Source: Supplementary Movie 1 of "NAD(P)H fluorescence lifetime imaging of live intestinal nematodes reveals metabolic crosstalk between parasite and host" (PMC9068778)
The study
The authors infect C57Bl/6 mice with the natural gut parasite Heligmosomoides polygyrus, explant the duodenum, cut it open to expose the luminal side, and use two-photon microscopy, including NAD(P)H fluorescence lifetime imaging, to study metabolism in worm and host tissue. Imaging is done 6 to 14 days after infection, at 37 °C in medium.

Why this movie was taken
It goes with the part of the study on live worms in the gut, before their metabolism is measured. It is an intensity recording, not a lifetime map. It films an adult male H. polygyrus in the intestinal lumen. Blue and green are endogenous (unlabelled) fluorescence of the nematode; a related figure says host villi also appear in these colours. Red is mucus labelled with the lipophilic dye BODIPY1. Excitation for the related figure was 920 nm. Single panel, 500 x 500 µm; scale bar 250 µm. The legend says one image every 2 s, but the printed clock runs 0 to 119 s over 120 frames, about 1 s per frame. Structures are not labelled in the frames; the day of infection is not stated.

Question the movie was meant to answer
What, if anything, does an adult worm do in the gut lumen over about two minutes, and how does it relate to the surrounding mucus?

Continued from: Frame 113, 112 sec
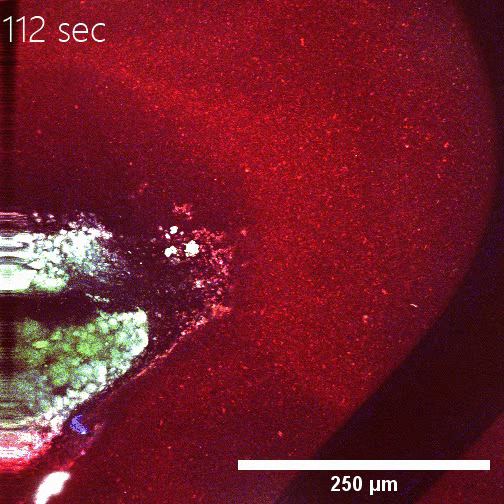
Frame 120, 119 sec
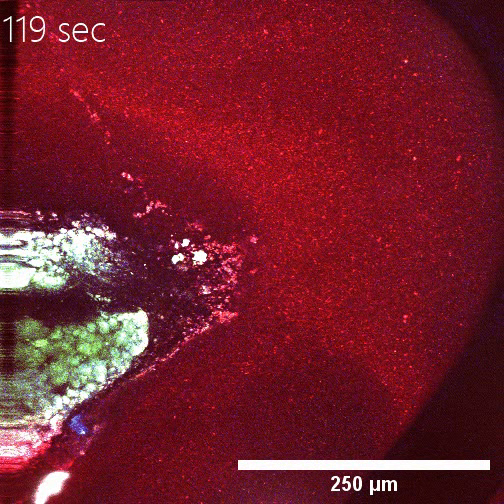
The worm resumes its swing after a near-pause. Its lower flank creeps at about 2-4 µm per second until 114 s, then retreats faster, reaching roughly 12-15 µm per second around 116-117 s before slowing to about 6, some 50 µm in all. Meanwhile the uppermost flank in view curls inward by some 20-30 µm, so the former hinge itself bends. This fits a renewed contraction shifting curvature along the body, although pull from unseen parts could contribute.

Labelled mucus follows the cuticle: a speck drifts about 40 µm after it once the swing resumes. A weakly labelled, sharply bordered layer spreads in behind, narrowing the brighter mucus into a tongue.

The clusters move about 10 µm toward the retreating flank while the mass stays fixed, again favouring loose debris beside anchored tissue. A labelled beaded strand appears behind them from 116 s, perhaps mucus drawn out or entering the focal plane.

Overall, the worm bends actively and repeatedly, and the mucus yields and flows around it.

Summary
The adult worm is alive and bends repeatedly in the opened duodenum, probably by local shortening of longitudinal muscle against its pressurised body and its tendency to coil at rest (PMC11461085); the muscle itself is not resolved. At 0 s it lies in an S against a fluorescent granular mass, probably a villus tip, and a lobe resembling a male's copulatory bursa enters the mucus pool until about 23 s. The worm re-bends and slides along its own curve until about 20 s, then bows slowly until about 29 s. Between 33 and 37 s it swings away quickly, by up to about 150 µm in one second, nearly stops at 41 s, and moves again so that its lower flank is out of view by 44 s. It swings back from about 58 s, presses on the tissue until about 74 s, holds and eases, then peels away slowly at about 10 µm per second from 86 to 119 s, nearly pausing around 113 s. BODIPY1-labelled mucus fills space as the worm leaves and is squeezed aside as it returns. The tissue yields under pressure and partly recovers, as an anchored, elastic structure would, but it also moves when the worm is away.

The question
The movie answers the first part clearly: the worm actively changes posture, with pauses. The S at 0 and 82 s and the open arcs at 36 and 119 s show this. No regular wave is evident, in line with the non-periodic stretching and coiling reported for isolated adults (PMC11461085). The second part is partly answered. Mucus borders the cuticle, yields and refills behind the body (36, 119 s), and thins to a narrow film where the worm presses on tissue (70, 82 s). It neither visibly holds the worm nor enters its interior, within one optical plane. The movie does not show feeding, villus coiling or net travel: no head is identified, the bursa-like lobe is not visibly joined to this body, and much of the body is outside the field. The speeds follow the printed clock and would halve at 2 s per frame.

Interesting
1. The worm makes a similar opening bend about ten times faster at 35–37 s than at 90–119 s. Both open the arc, away from the coiled resting posture, so recoil alone is an unlikely driver. Graded motor control, or a pull by unseen body, could explain the difference. The speed difference is clear; the cause is a guess. Whole-body fast volumetric imaging, with and without a paralysing drug, would separate active bending from recoil.

2. Brightly and weakly labelled material keeps sharp borders during refilling (36, 119 s), suggesting mucus and dilute fluid that mix poorly. I am moderately sure of the layering, less of its composition; uneven dye or depth changes could mimic it. A fluid tracer, a mucin stain and bead tracking would test this.

3. The presumed villus slips about 40 µm away from the departing worm between 34 and 45 s, comes back some 30 µm between 53 and 58 s with no worm touching it in this plane, and jumps about 10 µm against the worm's retreat at about 90 s. Neither compression rebound nor drag fits these directions. Villus or gut-wall contraction, or release of tissue pulled by sticky mucus, is plausible, with low to moderate confidence; a depth shift could contribute. Imaging an epithelial reporter in uninfected explants, with and without smooth-muscle blockers, would test it.

